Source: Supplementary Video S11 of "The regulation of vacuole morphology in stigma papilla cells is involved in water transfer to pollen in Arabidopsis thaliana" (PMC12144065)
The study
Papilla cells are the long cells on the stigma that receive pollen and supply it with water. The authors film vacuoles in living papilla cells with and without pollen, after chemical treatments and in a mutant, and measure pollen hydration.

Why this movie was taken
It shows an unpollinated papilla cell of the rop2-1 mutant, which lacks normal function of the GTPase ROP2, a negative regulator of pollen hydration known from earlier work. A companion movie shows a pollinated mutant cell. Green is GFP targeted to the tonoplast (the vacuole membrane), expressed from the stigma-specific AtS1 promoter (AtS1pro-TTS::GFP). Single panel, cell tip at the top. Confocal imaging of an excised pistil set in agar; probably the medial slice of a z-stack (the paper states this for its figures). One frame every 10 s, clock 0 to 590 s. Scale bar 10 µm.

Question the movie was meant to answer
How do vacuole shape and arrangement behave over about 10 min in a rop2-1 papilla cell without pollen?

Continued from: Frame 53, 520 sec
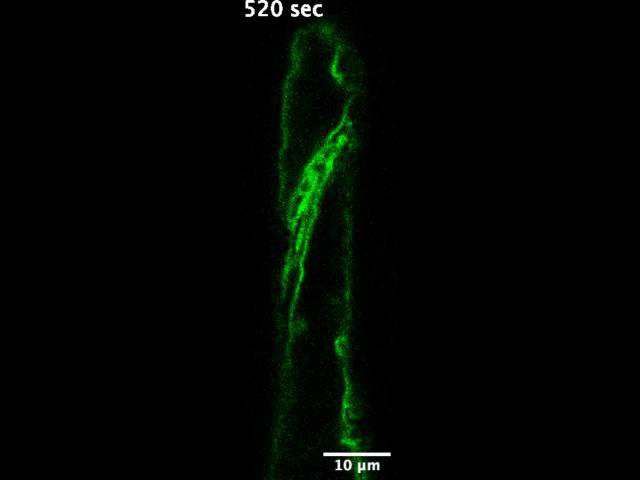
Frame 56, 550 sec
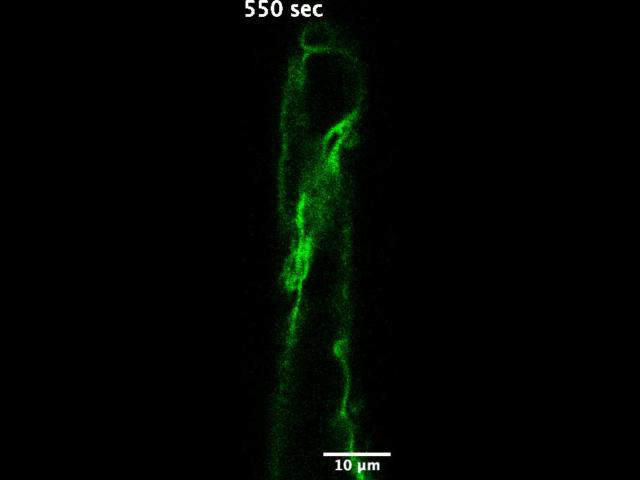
The tonoplast bundle across mid-cell comes apart into two anchored clusters while the tip is partitioned again. The bundle packs tighter at 530 s, then loosens by 540 s as its middle blurs. By 550 s a narrow loop around a dark pocket remains on one flank and a beaded cluster about 8 µm long on the other, with only diffuse signal between them. Actomyosin probably pulls the two ends apart, but that haze suggests the connecting sheet has tilted or left focus, so the upper lumen has not clearly opened basally.

At the tip, the dome narrows to a cone, then one shoulder peels inward by 540 s, separating from the flank tonoplast. By 550 s a membrane arches beneath the apex, capped by a ring about 4 µm wide. Cytoplasm probably wedges into this shoulder, though the ring could be a small vacuole or an open fold.

The basal zigzag straightens into a smooth curve, its slack apparently taken up, while the hook above stays put.

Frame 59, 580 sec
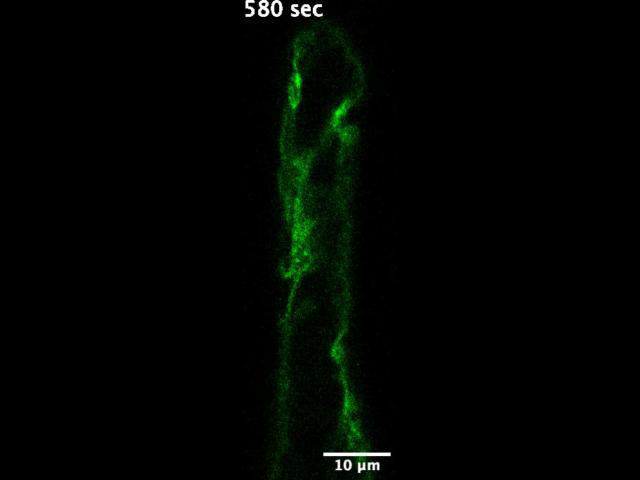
The tonoplast walls off the tip for about 20 s, then draws that partition back to the flank. The apical pocket widens from about 5 to 8 µm by 570 s as its floor becomes a continuous oblique membrane, one attachment sliding about 3 µm basally. By 580 s the floor is gone and a lens about 5 µm long, with dark pockets, lies against that flank. The floor probably folded onto the tonoplast there, but vacuole fusion or loss of focus would look similar.

At mid-cell, a pocketed mesh joins both clusters again at 560 s, so the earlier haze was more likely a tilted sheet than clusters pulled apart. The link then thins to a faint oblique band as membrane shortens into a rod on one flank and spreads as mesh on the other, probably by actomyosin pulling. A round body beside the rod brightens in place. The basal hook also holds, while the membrane below it straightens.

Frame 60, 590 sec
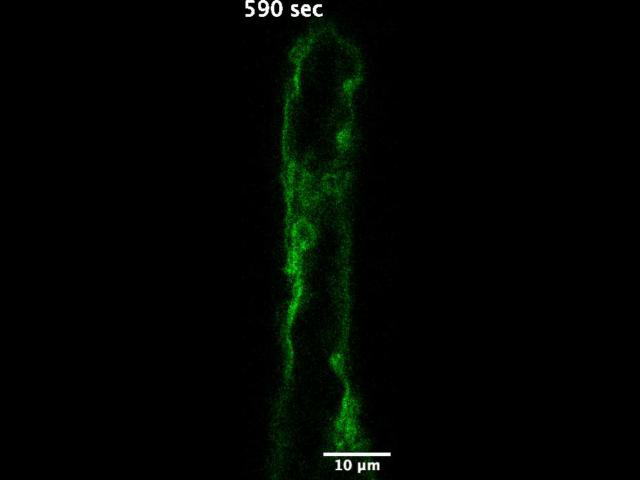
The tonoplast ends the movie still remodelling: the oblique link breaks from its flank, and its folds become rounded profiles. The rod disappears, leaving a small knob about 4 µm tipward where it met the flank, so it probably retracted there or tilted out of the slice. The round body beside it moves less than 1 µm. On the opposite flank, the apical lens thins to a line, while a rounded pocket about 3 µm wide appears just tipward of it on the shoulder. The lens may have emptied into this pocket or slid toward the apex; loss of focus would look similar.

At mid-cell, the mesh opens into a ring about 3–4 µm wide above a tightened strand. Diffuse membrane with a fainter ring still spans the cell, so an open lumen is not shown. Near the base, membrane thickens into a pocketed cluster, probably gathered by streaming, while the hook shifts about 1 µm basally.

Over 10 min, this *rop2-1* vacuole repeatedly subdivides and reopens without pollen, with one quieter phase. Without wild type here, ROP2's contribution remains unknown.

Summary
The papilla's vacuole stores water and supports turgor, while cytoplasm lies around it and in strands crossing it. Streaming cytoplasm, probably driven by actin and myosin, drags and folds the tonoplast; in other plant cells, disrupting actin removes such strands (PMC4411111, PMC6801981).

At 0–60 s, TTS::GFP shows a lumen subdivided by folds, small rings and a basal bridge, rearranging within 10 s. From 70 to 150 s these partitions withdraw to the flanks. At about 150–340 s the lumen looks long and mostly open: labelled membrane, which crossed more than half of the cell's interior at the start, covers only about 1% at 210–320 s. Slow creep continues, and basal bending begins at about 280 s. One flank body creeps tipward from about 170 s and speeds up tenfold by 350 s. From then membrane climbs and forks, and from 410 s the tip tonoplast folds too. Until 590 s, pocketed bundles, bridges and rings form and disperse repeatedly, some moving at 0.2–0.5 µm/s.

The peripheral tonoplast keeps roughly the same outline except where it folds inward, so I see no large volume change, although the wall is unlabelled. Separate vacuoles, fusion and fission cannot be told from open folds or focus shifts in one slice.

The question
Without pollen, this *rop2-1* vacuole changes continually between a subdivided and a largely open arrangement. It starts partitioned (0 and 60 s), appears as one long lumen in this slice (150–310 s), then is partitioned again in changing ways (390–590 s, for example 480 s). Folds mostly form and clear locally, and no arrangement proves final.

The movie answers the descriptive question partly: motility and changing shape are clear, but the number and connection of compartments are not. It cannot show that losing ROP2 function causes this. Companion videos of unpollinated cells from the 35Spro-TTS-GFP line, one untreated (Video S1) and one mock-treated (Video S3), also fold, partition and reopen within 10 min, so such remodelling is not peculiar to the mutant. With one cell each and a different promoter, they cannot exclude a difference in degree. Nor does this movie show water transfer.

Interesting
1. Remodelling slows for about three minutes, then resumes without pollen. Streaming may be episodic. Bleaching does not explain the lull: signal in the slice falls to a third, then recovers to about two-thirds, while the basal hook stays about equally bright. Membrane leaving this slice remains possible. The mock-treated cell also has sparser folds between two crowded phases, so the lull is probably not a mutant trait. Test: longer z-stack movies of many wild-type and mutant cells with an actin marker, with and without latrunculin.

2. The basal-flank hook outlasts its neighbours. It can be followed continuously from 150 s and creeps about 4 µm basally between 310 and 590 s, roughly half of that in the last 20 s, so "stays put" was too strong. Folds elsewhere move over ten times faster. It may be loosely tethered or shielded from streaming, with the tether perhaps yielding at the end. Fairly sure it is one body. Test: image it with actin and plasma-membrane markers, then depolymerise actin.

3. Several apparent pockets proved open, as at 460 and 490 s. One connected vacuole with deep folds could explain this; moderately likely. Test: fast three-dimensional imaging and photobleaching of a lumen marker. A monomeric GFP would show whether sticking of the marker promotes folding, a proposal still debated for vacuolar bulbs (PMC4411111).

